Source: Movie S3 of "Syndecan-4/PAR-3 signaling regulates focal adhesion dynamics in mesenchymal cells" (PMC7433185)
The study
The authors use cultured astrocytes and fibroblasts to study how the surface protein Thy-1 acts on cell adhesion and migration, and test what the receptor Syndecan-4 and the adaptor protein PAR-3 do in it.

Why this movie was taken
It is a control in a set of four that combine control or PAR-3 siRNA with Thy-1-Fc or TRAIL-R2-Fc. DI TNC1 cells (rat astrocyte line) received control siRNA and mCherry-vinculin (red, marks focal adhesions). They were kept 4 h in 10 µM nocodazole, which disrupts microtubules; it was then removed, letting microtubules regrow, and TRAIL-R2-Fc, the negative-control protein for Thy-1-Fc, was added. Single-channel live epifluorescence, one panel. Recording starts at washout and lasts 30 min. The methods say one image per min, but the file has 61 frames, so the frame interval is unsure (about 30 s if they span the 30 min evenly). No clock or scale bar is visible in the frames supplied.

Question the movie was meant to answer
In control cells given the control protein, do the vinculin-marked focal adhesions change after nocodazole removal, and if so, how and when?

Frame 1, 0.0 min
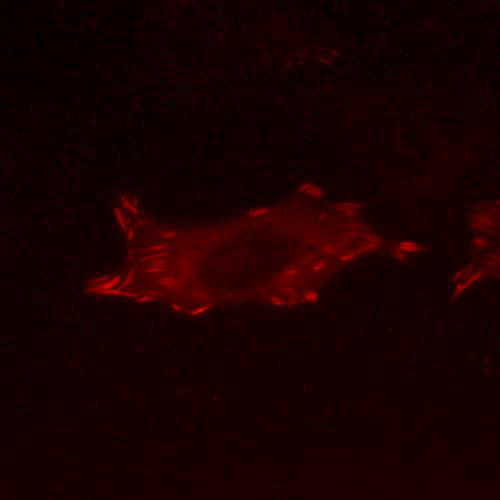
This rat astrocyte grips its substrate through focal adhesions, where integrins bind the matrix outside and, through talin and vinculin, hold actin bundles inside. Vinculin is recruited as tension opens binding sites in talin, so mCherry-vinculin reports adhesions that are probably carrying load. In fibroblasts, depolymerising microtubules frees GEF-H1, which activates RhoA and myosin II, so adhesions enlarge; after washout, regrowing microtubules reach them and promote disassembly through FAK, dynamin and clathrin-mediated integrin uptake, before they re-form. The movie tests whether that cycle runs with PAR-3 present and without Thy-1, which would engage αvβ3 integrin and Syndecan-4.

At washout the cell looks strongly anchored and contracted, as expected after four hours in nocodazole. Thick, elongated adhesions cluster at its corners, and the edge between the two corners at one end curves inward, suggesting pull between fixed points. Parallel streaks behind that edge probably lie at the ends of stress fibres. At the opposite end, a narrow extension is held by an isolated, vinculin-rich adhesion facing a neighbouring cell. Diffuse vinculin fills the cytoplasm around a dimmer centre, probably the nucleus. Microtubules and actin are unlabelled, so their state is inferred, and one frame cannot show that nocodazole enlarged these adhesions.

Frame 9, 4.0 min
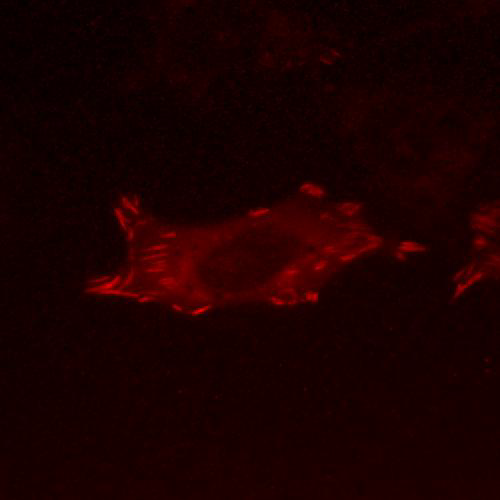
The astrocyte keeps nearly all of its adhesions through the first four minutes, so any microtubule-driven release has not yet become visible. The corner clusters, the parallel adhesions behind the inward-curved edge and the isolated anchor of the narrow extension all stay in place with much the same vinculin signal, and the cell outline neither retracts nor spreads. Actomyosin pull and anchorage therefore probably remain balanced. Adhesions along the lower margin look slightly more separated, but this is too small to distinguish from a focus shift.

A delay is plausible: nocodazole must leave the cell, and microtubules must then regrow to the periphery. In fibroblasts, adhesions disassemble mainly after regrowing microtubules reach them, many minutes after washout. GEF-H1 released earlier may also still be sustaining RhoA activity here. Stable adhesions do not mean static molecules, since vinculin can exchange within an adhesion that keeps its shape.

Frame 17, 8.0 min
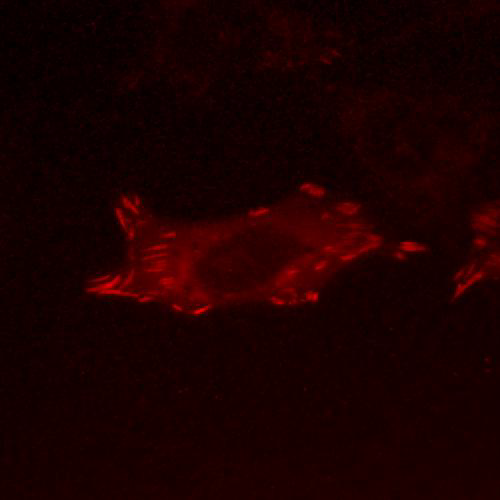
The astrocyte is still holding its grip eight minutes after washout, with no visible wave of adhesion disassembly. The corner clusters, the parallel adhesions behind the inward-curved edge and the anchor of the narrow extension keep their positions, lengths and nearly the same vinculin signal, and the neighbouring cell's adhesions also persist. The slight separation noted along the lower margin has not progressed, so it was probably not the start of release.

Because the inward-curved edge neither relaxes nor pulls in further, contractile load on these adhesions has probably changed little. Neither the medium change nor the control protein has caused a rapid loss or visible growth of adhesions in this cell. Microtubules may not yet have reached the adhesions, or they may have arrived without yet triggering integrin uptake; without a tubulin marker, the movie cannot separate these possibilities. In fibroblasts, release can come later than this, so the stability does not yet argue against a microtubule-driven response.

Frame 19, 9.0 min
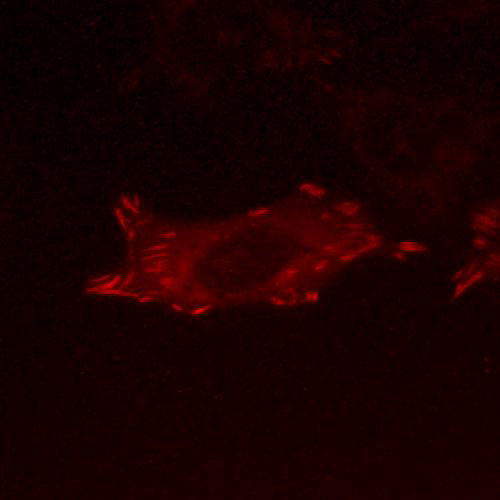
The astrocyte's adhesions do not visibly change over this minute. The corner clusters, the parallel row behind the inward-curved edge and the anchor of the narrow extension all keep their place and shape, and the cell margin stays put. Small differences in vinculin signal are no larger than frame-to-frame flicker.

The interval is short compared with the several minutes a large adhesion usually takes to disassemble in other cells, so a slow release could be starting below what this movie can resolve. Still, no adhesion shortens, splits or slides inward, as might be expected if its hold on the matrix or on actin were failing. The attachments are therefore probably still carrying a steady pull nine minutes after washout, with vinculin loss and recruitment close to balanced.

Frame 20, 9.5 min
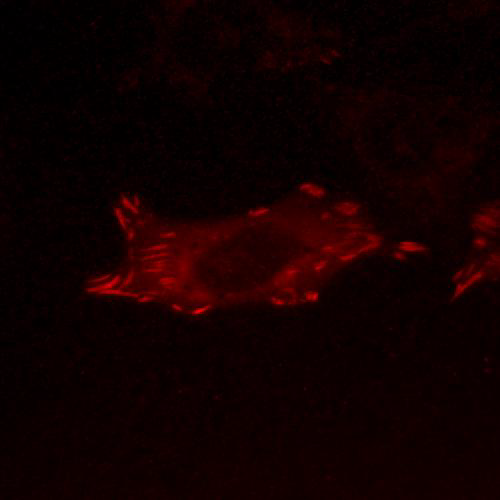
The astrocyte keeps its grip unchanged over this half minute: no adhesion is lost, gained, shortened or moved, and the margin between the anchored corners neither retracts nor advances. The parallel adhesions behind the inward-curved edge look slightly better separated, but they keep their ends and spacing, so this is probably image sharpness rather than remodelling. The diffuse vinculin in the cytoplasm dims slightly, but so does the cell-free background, so this does not show vinculin moving from the cytosol into adhesions.

Adhesions near the cell centre are as stable as those at the tips. Microtubules regrowing outward from the centrosome would probably reach the inner ones first, so an early release might be expected there, yet none is visible. At about 9.5 minutes, this control cell still shows no detectable adhesion response to washout.

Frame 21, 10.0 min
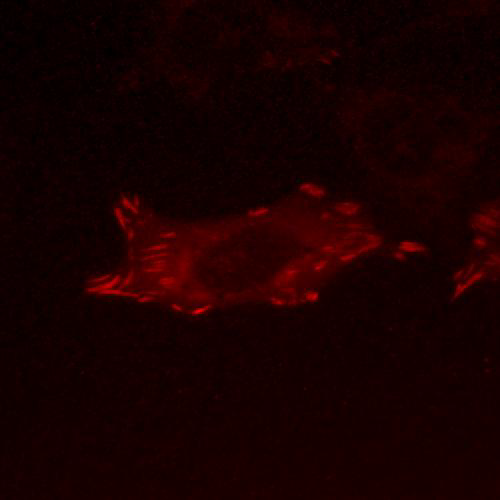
The astrocyte's adhesions again show no detectable change over this half minute, so the balance between vinculin recruitment and loss probably still holds ten minutes after washout. The corner clusters, the parallel row behind the inward-curved edge and the anchor of the narrow extension keep their lengths and positions, and the margin between them does not move. A small group of adhesions on the lower margin, below the nucleus-like dim area, looks slightly softer, but its members stay in place and the cell-free background has brightened too, so this is not evidence of vinculin leaving.

The neighbouring cell's adhesions are equally steady, so the lack of response is not peculiar to one cell, though two cells are a small sample. If regrowing microtubules have begun to target these sites, that contact has not yet produced visible release.

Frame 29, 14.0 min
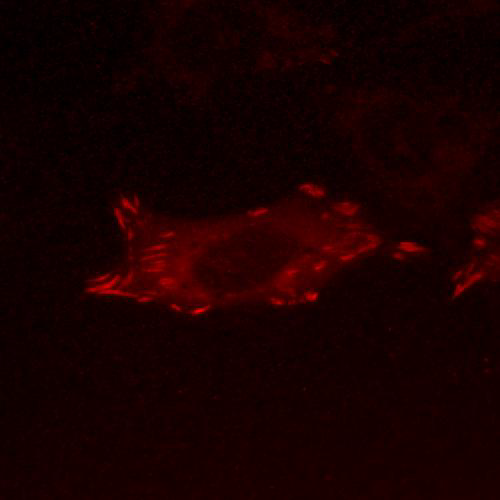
The astrocyte still holds its adhesions across these four minutes, so no wave of release has begun by 14 minutes after washout. The corner clusters, the parallel row behind the inward-curved edge and the anchor of the narrow extension keep their positions and approximate lengths, and the margin neither relaxes nor retracts. The small group on the lower margin looks more beaded and the inner part of it fainter, but the change is gradual and slight, so it could be minor local vinculin turnover or focus. Slight dimming affects the diffuse cytoplasmic vinculin as well as some adhesions, which fits bleaching or focus better than vinculin leaving adhesions for the cytosol.

In fibroblasts, microtubules have often regrown substantially by this time and adhesion loss starts around or after it. If regrowth is similar here, the presence of microtubules alone has probably not been enough to trigger release, although a later response remains possible.

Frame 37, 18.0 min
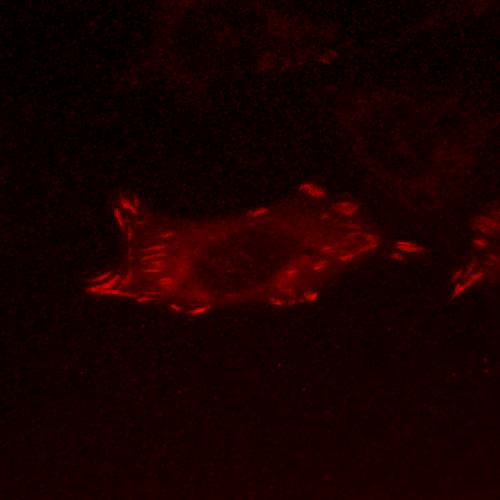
The astrocyte remains anchored 18 minutes after washout, but its outlying adhesions are starting to remodel. The anchor of the narrow extension begins to shift toward the cell body: both it and the small adhesion beside it reach slightly further inward, while the anchor's outer taper weakens. At the lower corner, vinculin gathers in a patch just behind the tip, and the neighbouring cell's outermost adhesion gains vinculin near its end too. These changes point in different directions in the field, so a drifting stage would not produce them all. Continued actomyosin pull on the most distant adhesions could explain them, through extra vinculin recruitment at one site and slow inward movement at another.

The parallel row behind the inward-curved edge keeps its members and spacing, and the edge neither slackens nor retracts, so there is still no cell-wide release. Control siRNA should leave PAR-3 in place, so its presence, even with whatever microtubules have regrown, has not been enough to trigger one so far. Vinculin alone cannot tell whether regrowth is slow or microtubules arrive without releasing adhesions.

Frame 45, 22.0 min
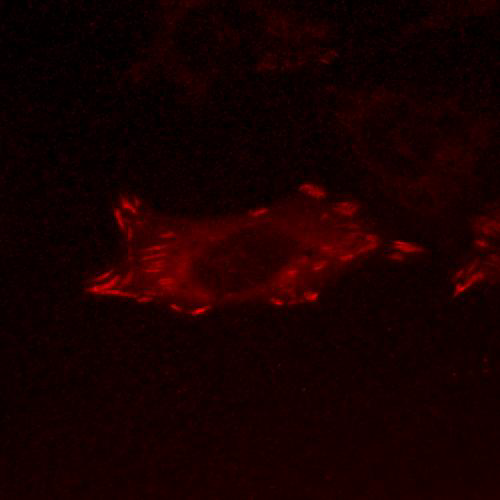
The astrocyte still shows no wave of adhesion release at 22 minutes, but the anchor of its narrow extension is now clearly remodelling toward the cell body. Both the main adhesion and the small one beside it reach further inward, and the main adhesion also loses vinculin at its outer end, so this is more a shift of the whole site than one-sided lengthening. Since 14 minutes the anchor has moved by roughly a sixth of its own length. Sliding under actomyosin pull could do this, as could new assembly at the inner end with loss at the outer end; a focus change would not shift both adhesions in one direction.

Elsewhere, the parallel row and both corner clusters hold their places, and the inward-curved edge neither slackens nor retracts. The lower corner keeps its vinculin-rich patch near the tip while its inner tail weakens slightly, and the inner arc of the lower-margin group is fading. The neighbouring cell's outermost tip also weakens while vinculin gathers just behind it. Remodelling is therefore local and differs between sites, rather than the synchronous release expected if microtubule regrowth had triggered the whole cell.

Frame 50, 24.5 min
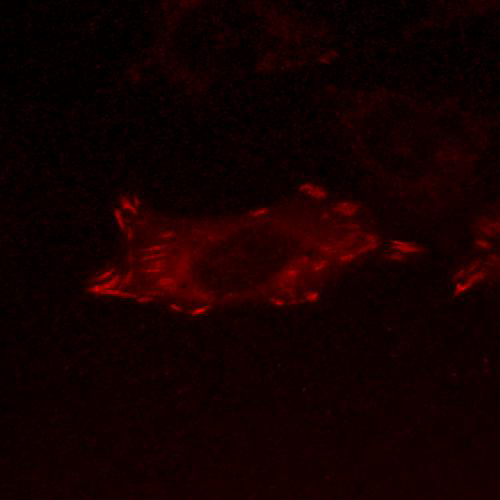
The astrocyte keeps its adhesions through 24.5 minutes, so the cell-wide release expected from a microtubule-triggered response is still absent. The parallel row behind the inward-curved edge keeps its members and spacing, both corner clusters hold their places, and the edge neither slackens nor retracts, which suggests that contractile pull is still being resisted. The outermost tip of the lower corner cluster is slightly fainter, but the vinculin-rich patch just behind it persists, so the corner keeps its grip.

The anchor of the narrow extension continues to gain vinculin on its side toward the cell body, where it and the small adhesion beside it now end in short prongs. Its outer end changes little over these two and a half minutes, so assembly at the inner end is presently outrunning loss at the outer end. This steady progress in one direction fits remodelling along the line of pull better than a passing fluctuation. Vinculin signal falls slightly in the cytoplasm as well as in several adhesions, including in neighbouring cells, so bleaching or focus is likelier there than vinculin moving out of adhesions into the cytosol.

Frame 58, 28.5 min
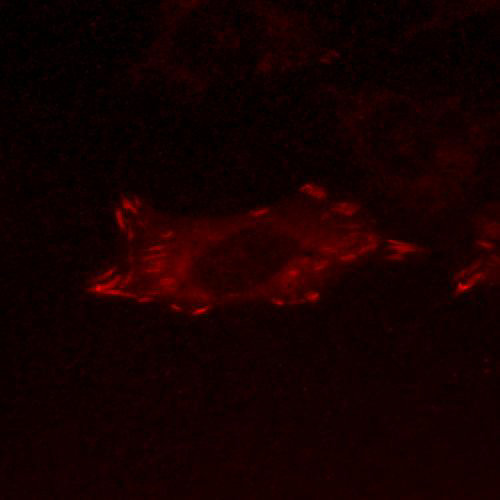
The astrocyte is still firmly attached at 28.5 minutes, so the recording is nearly over without a cell-wide release. Both corner clusters persist and the inward-curved edge between them does not retract. The anchor of the narrow extension, however, is moving rather than being reinforced in place: vinculin builds up further toward the cell body while the outer end clearly withdraws. In HT1080 cells, microtubule targeting triggers a local burst of contractility that makes adhesions slide inward before they disassemble [PMC11217342]; whether the slower movement here has that cause is unknown, because microtubules are unlabelled.

The parallel row dims with the cytoplasm but keeps its ends facing the curved edge; only its uppermost member is clearly shorter, at the end toward the cell body. The lower-margin group fades more than its neighbours, which is local vinculin loss beyond the general dimming. The cell is therefore exchanging grip at a few outlying sites while most adhesions stay balanced. Wider release may need an additional signal, such as Thy-1 engaging integrin and Syndecan-4. Slow regrowth or incomplete recovery from nocodazole remains possible, and a response later than 30 minutes would be missed.

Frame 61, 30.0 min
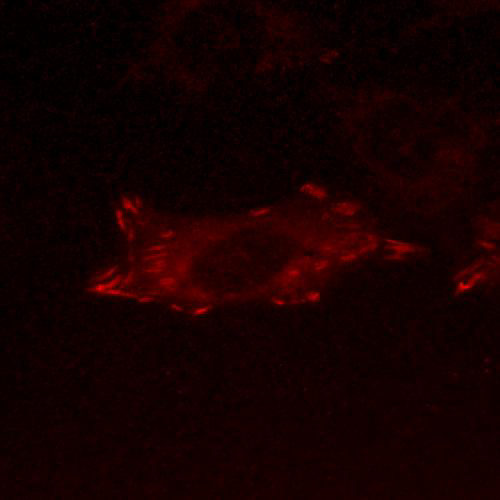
The astrocyte ends the recording still anchored, with one site still on the move. Over this last minute and a half the anchor of the narrow extension shifts a little further toward the cell body, whereas the parallel adhesions behind the inward-curved edge remain separate and in place. Both corner clusters persist, the edge between the corners does not retract, and the neighbouring cell still holds on although the outer tip of its foremost adhesion has drawn back a little.

In this control cell, washout and the control protein were therefore followed by no wave of adhesion loss or growth within about 30 minutes, but by slow local remodelling that became visible from about 14 to 18 minutes. The anchor moved inward by roughly two-fifths of its length, vinculin gathered near the tip of the lower corner, and part of the lower-margin group faded. Actomyosin pull probably continues to load the outlying adhesions while vinculin gain and loss stay close to balanced elsewhere. Persistent adhesions do not show that microtubules failed to regrow, and whether Thy-1 or PAR-3 alters this stability can only be judged against the companion movies and more cells.

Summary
Integrins grip the matrix and, through talin and vinculin, resist actomyosin pull. In fibroblasts, nocodazole raises RhoA-driven contractility and enlarges adhesions; regrowing microtubules then promote their release through FAK, dynamin and integrin uptake, in one study by about 15 min after washout [PMC2270904].

This astrocyte began strongly anchored, with adhesions at its corners, margins and narrow extension. Up to 14 min it changed little, apart from slow fading in a lower-margin group. From about 14 to 18 min its outlying adhesions remodelled. The extension's anchor moved steadily toward the cell body, gaining vinculin on its inner side and losing it at its outer end, until by 30 min it had shifted by about two-fifths of its length. At the lower corner, vinculin gathered in a patch near the tip. The parallel adhesions behind the inward-curved edge kept their edge-facing ends; only the uppermost shortened clearly, at its inner end. Most adhesions and the curved edge persisted, so contractile pull probably stayed nearly balanced by anchorage.

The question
The movie answers partly. In this control cell, focal adhesions do not undergo a cell-wide wave of disassembly or growth within about 30 min. They do show limited, local change from about 14 to 18 min: one anchor moves inward, one corner gains vinculin near its tip and part of the lower margin fades, while most sites remain. Focus and bleaching explain a general dimming after about 24 min, but not the anchor's one-directional shift. By contrast, the cell in the companion Thy-1-Fc movie loses about half its spread area within 30 min, so a response of that size would have been seen here. Timing depends on an unsure frame interval. With no pre-washout frames, no microtubule label and one main cell per movie, these recordings cannot show that washout caused the changes, or establish what Thy-1 or PAR-3 does.

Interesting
The extension's anchor gains vinculin toward the cell and loses it at the outer end. This could be sliding under actomyosin pull, or assembly at one end with loss at the other, perhaps before the extension retracts. In HT1080 cells, microtubule targeting makes adhesions slide inward and disassemble through a local burst of contractility [PMC11217342], so a late microtubule effect is possible. I am confident of the shift, not of the mechanism. Photoconvertible vinculin with labelled microtubules and actin, with or without low-dose blebbistatin, would separate these.

The neighbouring cell's foremost adhesion also loses its outermost tip after about 18 min while vinculin gathers just behind it. The two cells may be responding to each other, or each may be contracting independently. Confidence in the link is low; comparing isolated and paired cells would test it.

Vinculin gathers near the tip of the lower corner while the parallel row stays steady and the inner part of the lower-margin group fades. Uneven tension, highest at the corners, could favour vinculin recruitment at some sites and loss at others. Confidence in the pattern is moderate and in its cause low; TIRF imaging with labelled microtubules and a vinculin tension sensor would test it.

